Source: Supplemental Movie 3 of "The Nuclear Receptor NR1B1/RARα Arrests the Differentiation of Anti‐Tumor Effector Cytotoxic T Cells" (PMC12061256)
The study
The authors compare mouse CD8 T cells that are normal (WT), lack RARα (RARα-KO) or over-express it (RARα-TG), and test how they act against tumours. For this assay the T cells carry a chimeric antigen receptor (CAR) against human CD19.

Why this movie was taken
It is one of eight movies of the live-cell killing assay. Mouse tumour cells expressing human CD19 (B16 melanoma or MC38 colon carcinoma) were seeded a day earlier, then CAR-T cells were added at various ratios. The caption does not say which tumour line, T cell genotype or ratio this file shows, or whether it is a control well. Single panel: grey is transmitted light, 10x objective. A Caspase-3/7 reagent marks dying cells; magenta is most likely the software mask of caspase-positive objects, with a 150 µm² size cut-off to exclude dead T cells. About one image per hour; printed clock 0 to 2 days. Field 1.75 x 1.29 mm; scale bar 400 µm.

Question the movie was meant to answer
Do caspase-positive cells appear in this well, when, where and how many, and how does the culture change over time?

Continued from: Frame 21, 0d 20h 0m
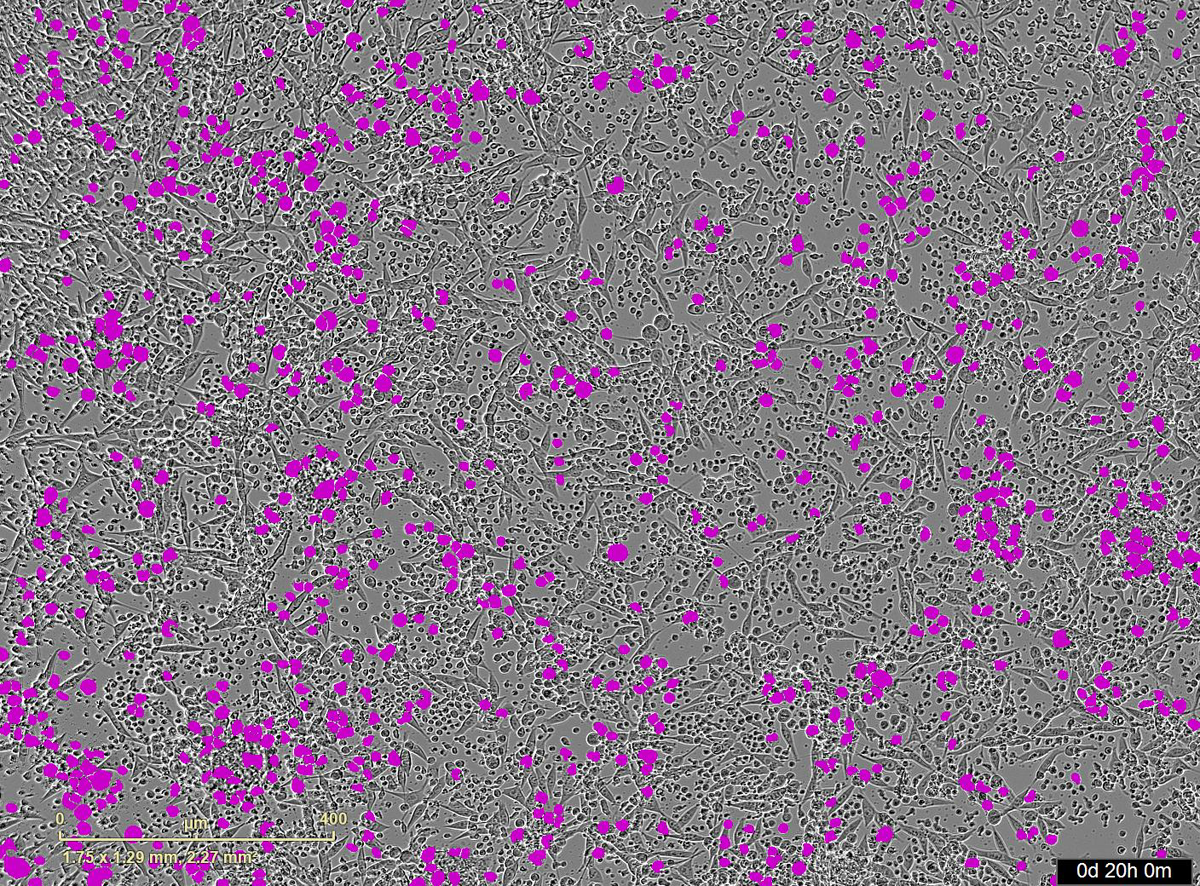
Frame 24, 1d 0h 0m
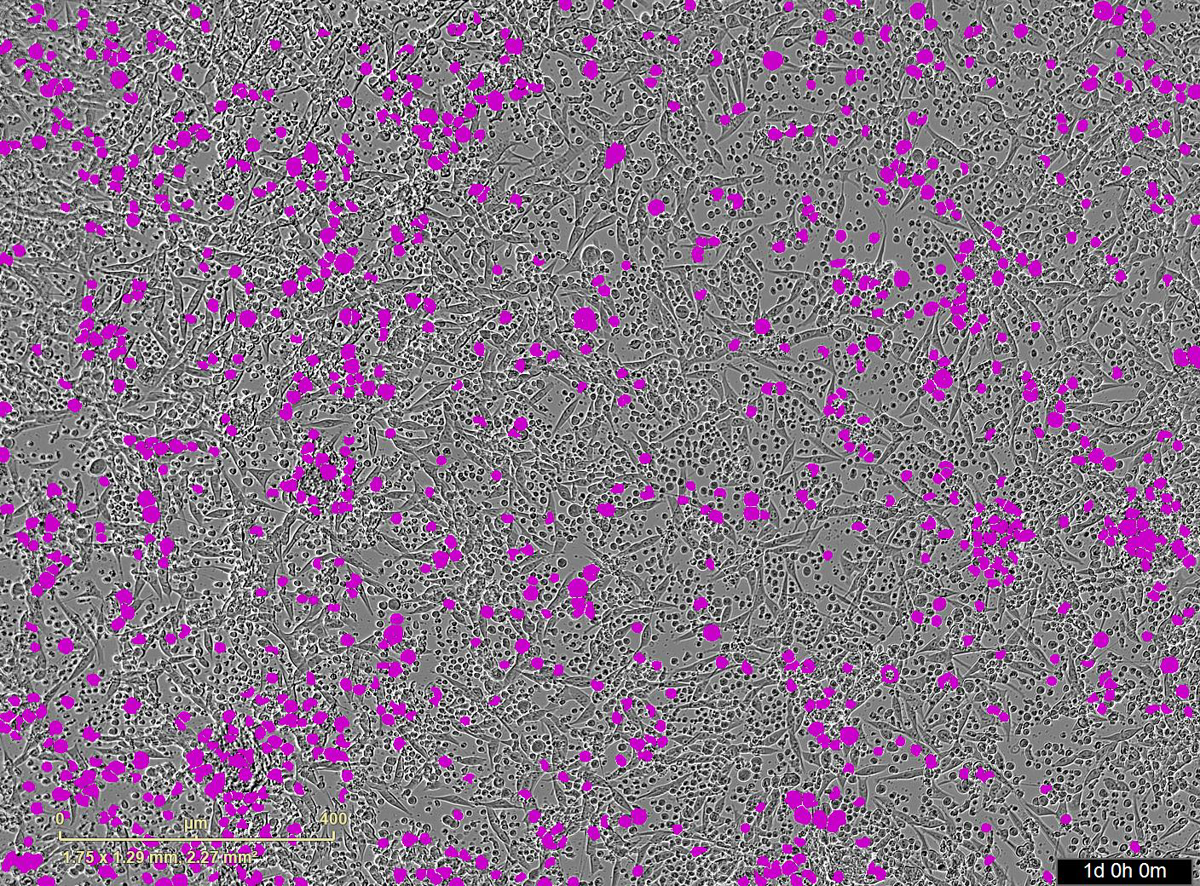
Killing and tumour cell survival coexist a day into co-culture, with the rise nearly spent. Caspase-3/7-positive objects reach about 600, only some 25 more than at 20 h, though their total area grows by about an eighth. A well of this assay without visible T cells has about 20 at this time, so nearly all this signal still depends on the T cells.

T cells are holding together at a few long-lived sites. The lower-left clump, the cluster left of centre and the two on the right all stay rich in positives. The right-edge group packs tightly by 22 h and remains so; the lower-left site opens slightly at 21 h and is dense again by 24 h. A further group of positives has appeared at the bottom edge, right of centre. Adhesion to targets and to neighbouring T cells probably maintains these sites, although T cells dying inside them could supply some of the smaller marks. By contrast, the positive group near the left edge loosens by 24 h.

Between these sites, small round cells and unmarked spindle cells have filled nearly all the bare substrate. Tumour cell growth, spreading and migration probably contribute, as could T cell division. The surviving layer is still not clearly thinned.

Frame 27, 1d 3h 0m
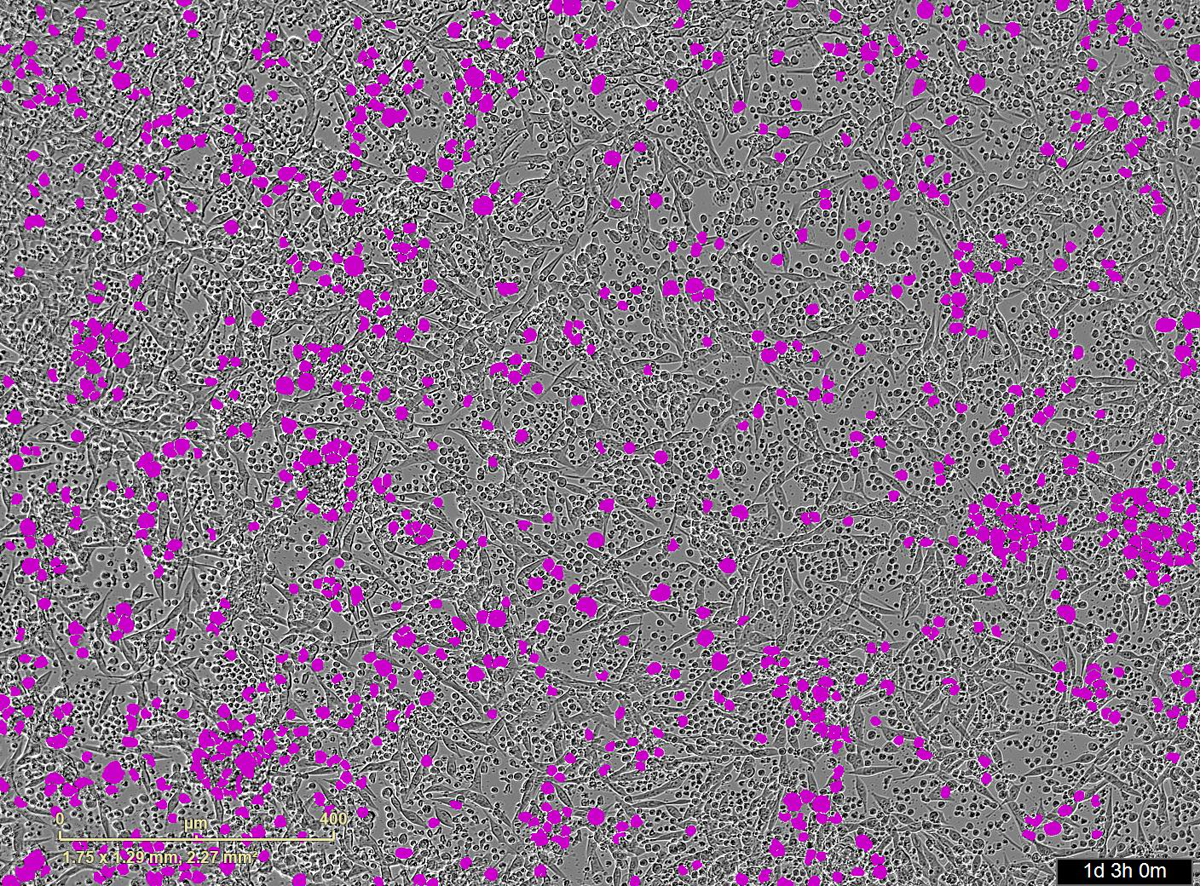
Killing has now levelled off, with caspase-3/7-positive objects holding at about 610-620 for three hours, but T cells are reorganising local death sites. Near the left edge, a loose scatter of positives becomes a tight group by 2 h into the second day and holds at 3 h, within a crowd of T cells. T cells may be converging on fresh targets there, although dying cells drawn together in a T cell aggregate would look similar.

The cluster left of centre changes differently: positives that lay partly inside it now form a rim around a grainy, unmarked core. The core probably holds live T cells or older debris that has lost its signal, with recent deaths at the edge, but mask failure in such a dense pile is also possible. The two right-hand sites persist, and positives also gather in the lower centre-right.

T cells and unmarked tumour cells also move into the gap near the left edge. Spindle-shaped survivors remain widespread, so killing is still not clearing the layer.

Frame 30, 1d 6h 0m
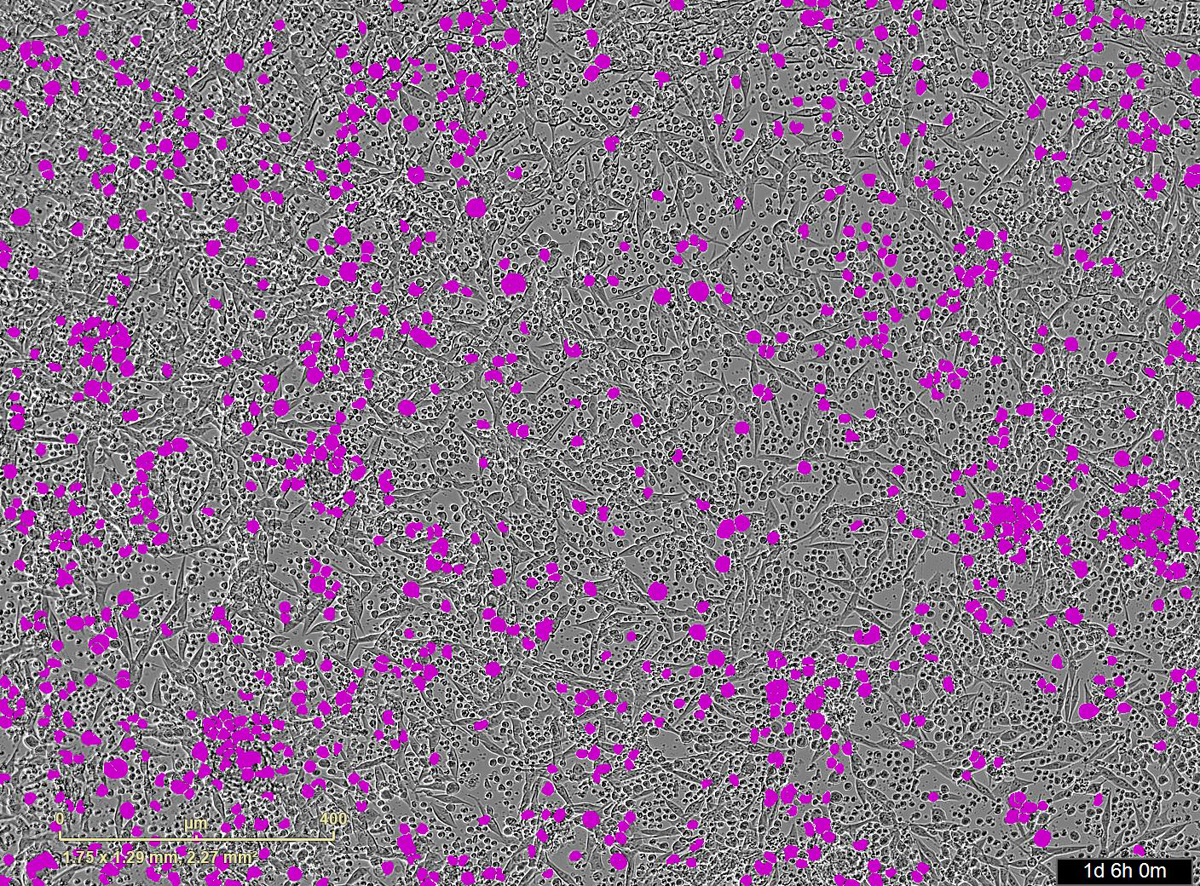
The culture is slowing down while caspase-positive objects stay at about 620-630. Close to six in ten marks now keep their place from one hour to the next, against fewer than four in ten before 20 h, so more of the signal is retained and less of it is new death. Crowding probably contributes, since a well without visible T cells also becomes less mobile as it fills. T cells may also tire as medium acidifies: in other work lactic acidosis reduced their motility and killing (PMC7753121). Neither acidity nor exhaustion is reported here.

Dying cells are rearranging around long-lived T cell sites. In the cluster left of centre, the rim of positives breaks up within an hour, partly re-forms, and by 6 h lies mostly along one side of the grainy core. The rim I described at 3 h was therefore a passing arrangement, not a stable zone of death around the core. The left-edge, lower-left and two right-hand sites persist.

Near the left-hand gaps, unmarked tumour cells still extend long, thin processes over bare substrate close to many T cells. They are attached and probably motile, so survivors are holding ground, and the layer is still not clearly thinned.

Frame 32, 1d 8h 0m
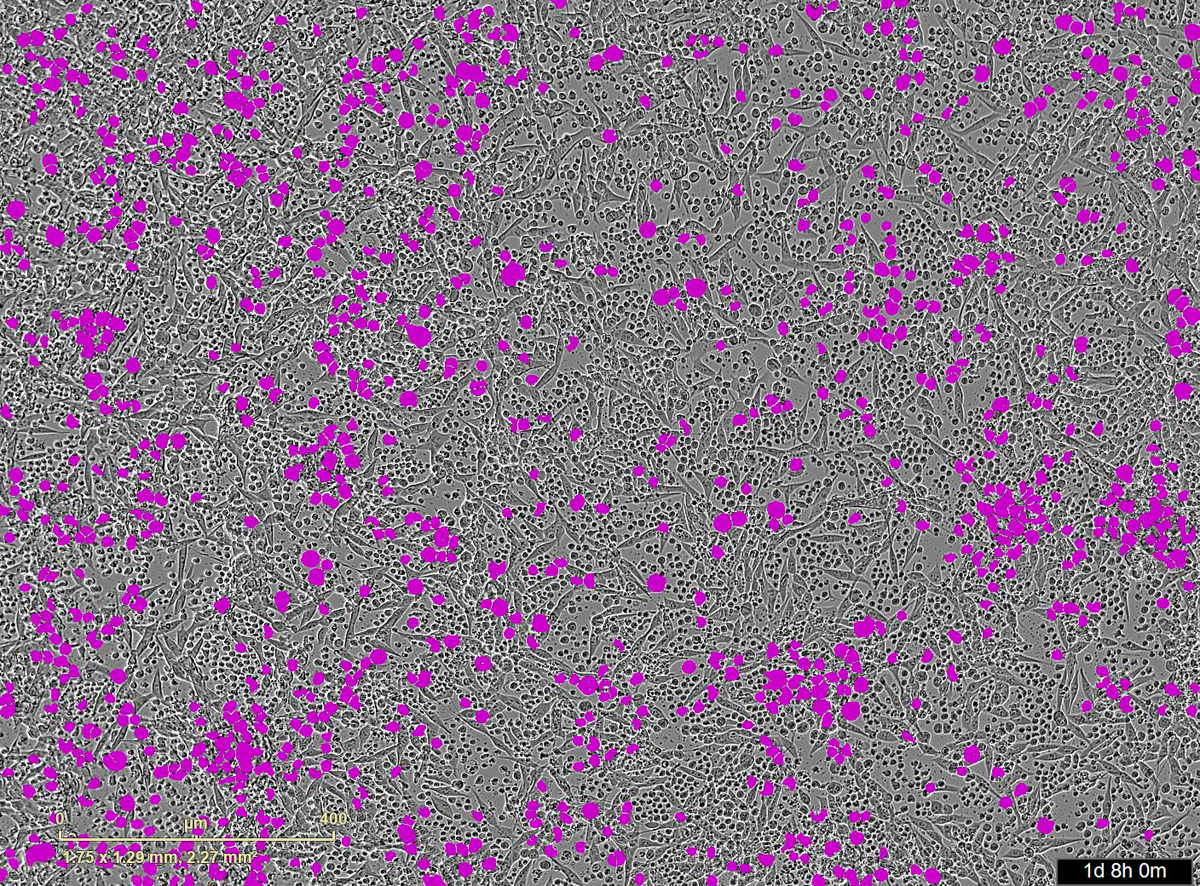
Killing stays on its plateau, with caspase-3/7-positive objects at about 625-630, but a death site is building up in the lower centre-right. Scattered positives there gather by 7 h and form a broad patch of several dozen by 8 h. T cells may have converged on fresh targets, with deaths spreading between neighbours, though dying T cells drawn into an aggregate would look similar. To its right, a small group of positives disperses.

Turnover is uneven. About eight in ten of the large positives, often 25-40 µm across, stay in place from hour to hour, so these probable tumour cells, or merged neighbours, keep their signal for at least two hours. Small marks change more; those that vanish may be loose fragments or dying T cells. Yet well over half of the small marks also stay put, so my earlier account of general replacement no longer holds, and much of the plateau is retained signal rather than new death.

Broad, nucleated tumour cells and long spindles remain attached among abundant T cells, with no clear thinning.

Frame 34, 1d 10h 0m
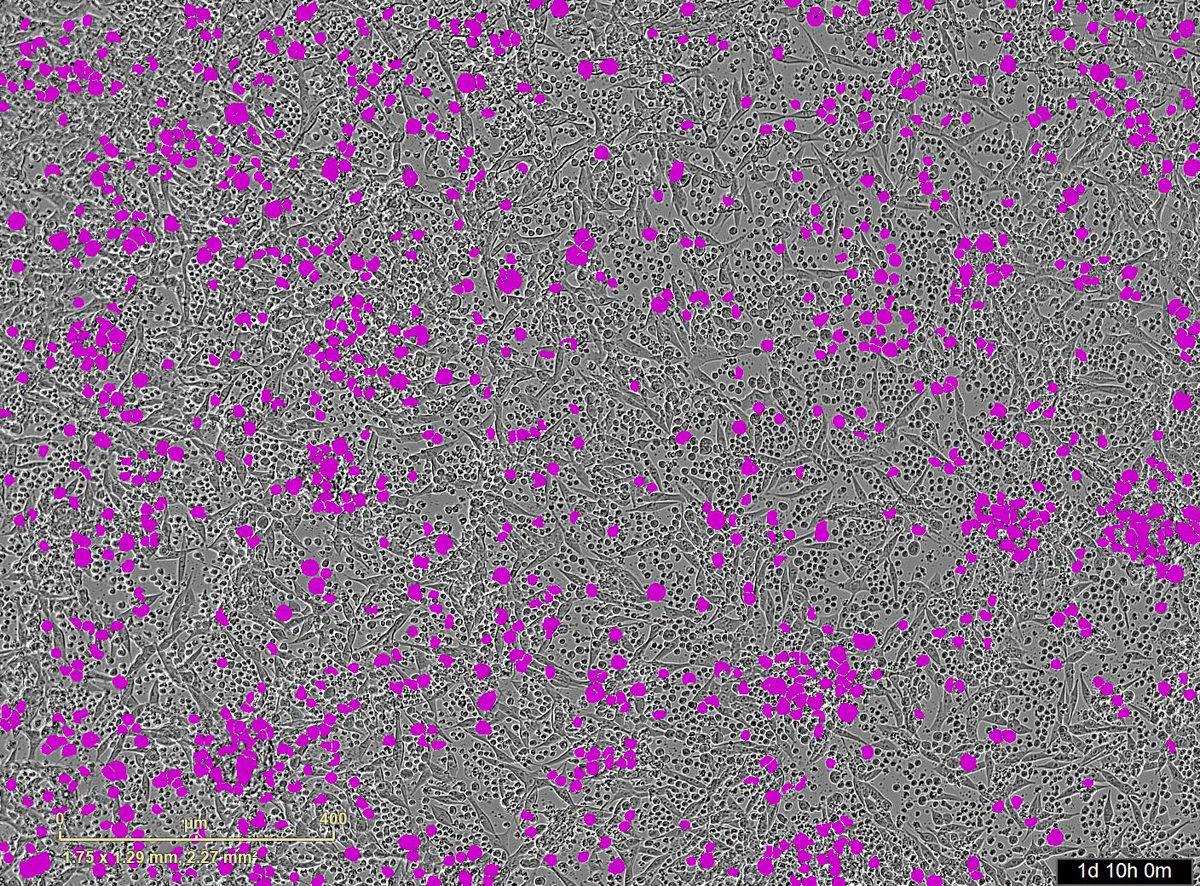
Killing remains on its plateau, with no clear net change from about 630 caspase-3/7-positive objects, but dying cells are becoming more concentrated in T cell-rich sites. The lower centre-right patch persists through 10 h, so it is more than a passing scatter. Below it, positives at the bottom edge, which had loosened by 8 h, condense again into a dense group. Left of centre, positives close in on the grainy core by 10 h. That core is therefore not permanently unmarked; fresh deaths there or rearrangement of dying cells could explain the change. T cells may be converging on targets at these sites, although aggregation of dying T cells remains possible.

About two in three marks of all sizes now keep their place for an hour. Several large positives, including an adjacent pair in the left-hand gap, barely move over two hours, again suggesting retained signal in dead tumour cells. Long unmarked spindle cells stay attached around them, so survival remains widespread.

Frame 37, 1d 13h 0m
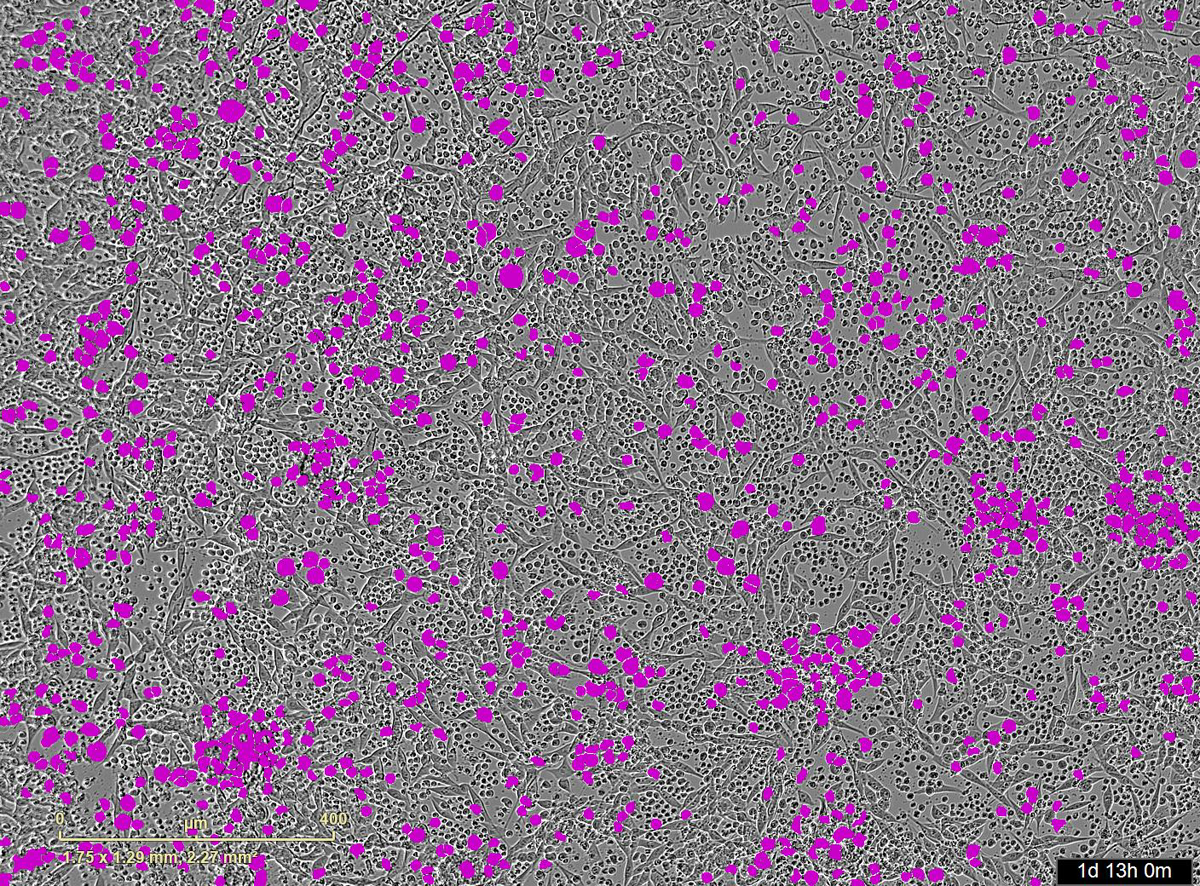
Killing stays on its plateau at about 630-640 caspase-3/7-positive objects, but the T cell-rich death sites are changing shape. In the lower centre-right patch, positives spread out by 12 h and draw together again by 13 h, and the group on the right next to the edge site opens only slightly. Dead cells losing adhesion and T cells moving among them would explain such small shifts. The lower-left hot spot tightens again at 13 h. Positives that had filled much of the grainy core left of centre at 11 h progressively leave it, so its pattern still reflects rearrangement rather than steady spread of death.

About seven in ten marks now keep their place for an hour. Several large positives, including two in the upper left half and the pair in the left-hand gap, stay nearly in place for three more hours. Dead tumour cells can therefore keep their signal longer than I had shown, which further weakens the plateau as a measure of new killing. Unmarked spindle cells remain widespread, with only local bare gaps.

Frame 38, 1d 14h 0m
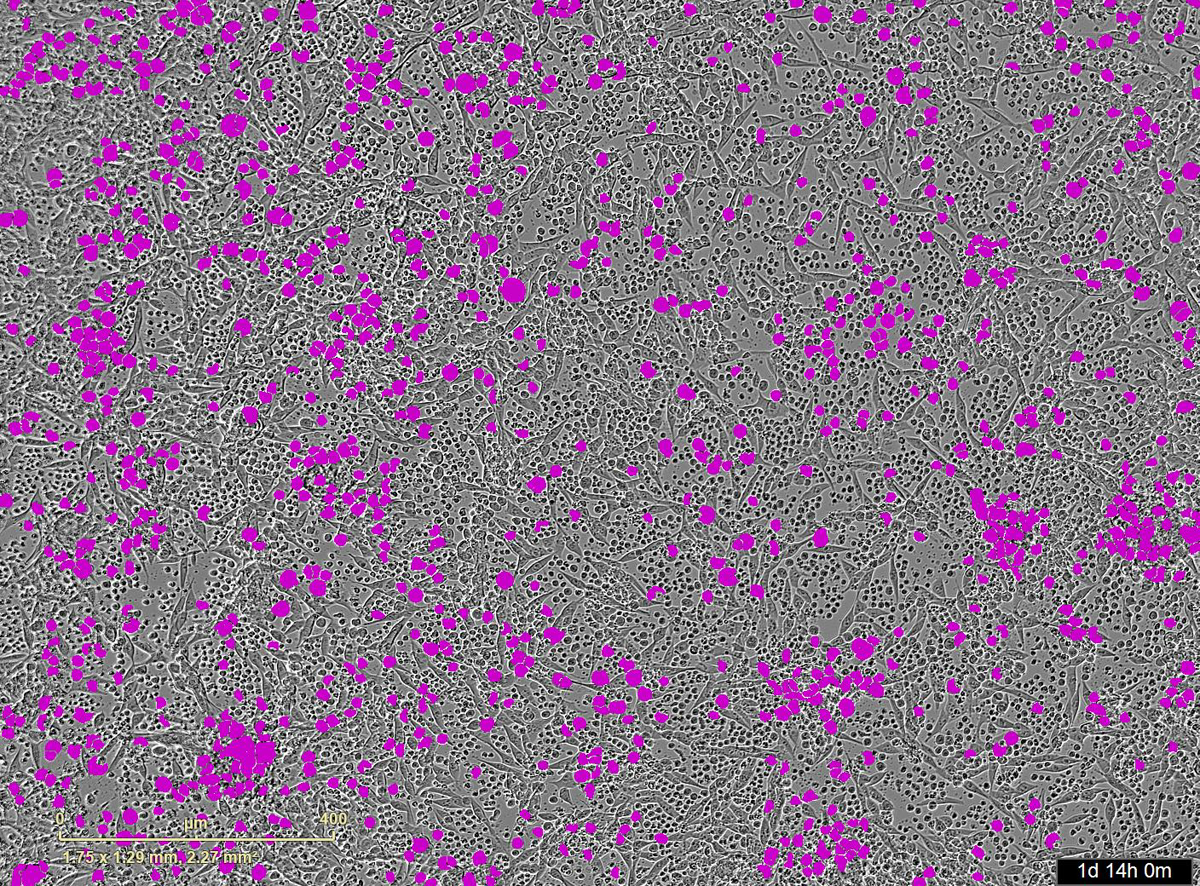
Killing stays on its plateau, with no clear net change from about 635 caspase-3/7-positive objects, but dying cells gather more densely at one T cell-rich site. Near the left edge, a group of roughly a dozen positives grows to about 20 within the hour. Some of this may be merged marks being separated, but the group also covers more area, so new deaths or dying cells drawn into the aggregate probably contribute.

Left of centre, positives again form a broken rim around the grainy core, which has lost more of its marks. Its return favours a persistent pile of live T cells or old debris there, although the mask may still fail inside it. The other dense sites on the right and in the lower centre-right are little changed.

The large positives in the upper left half and the pair in the left-hand gap keep their places relative to neighbours, extending the evidence for retained signal. Unmarked spindle cells remain attached among abundant T cells.

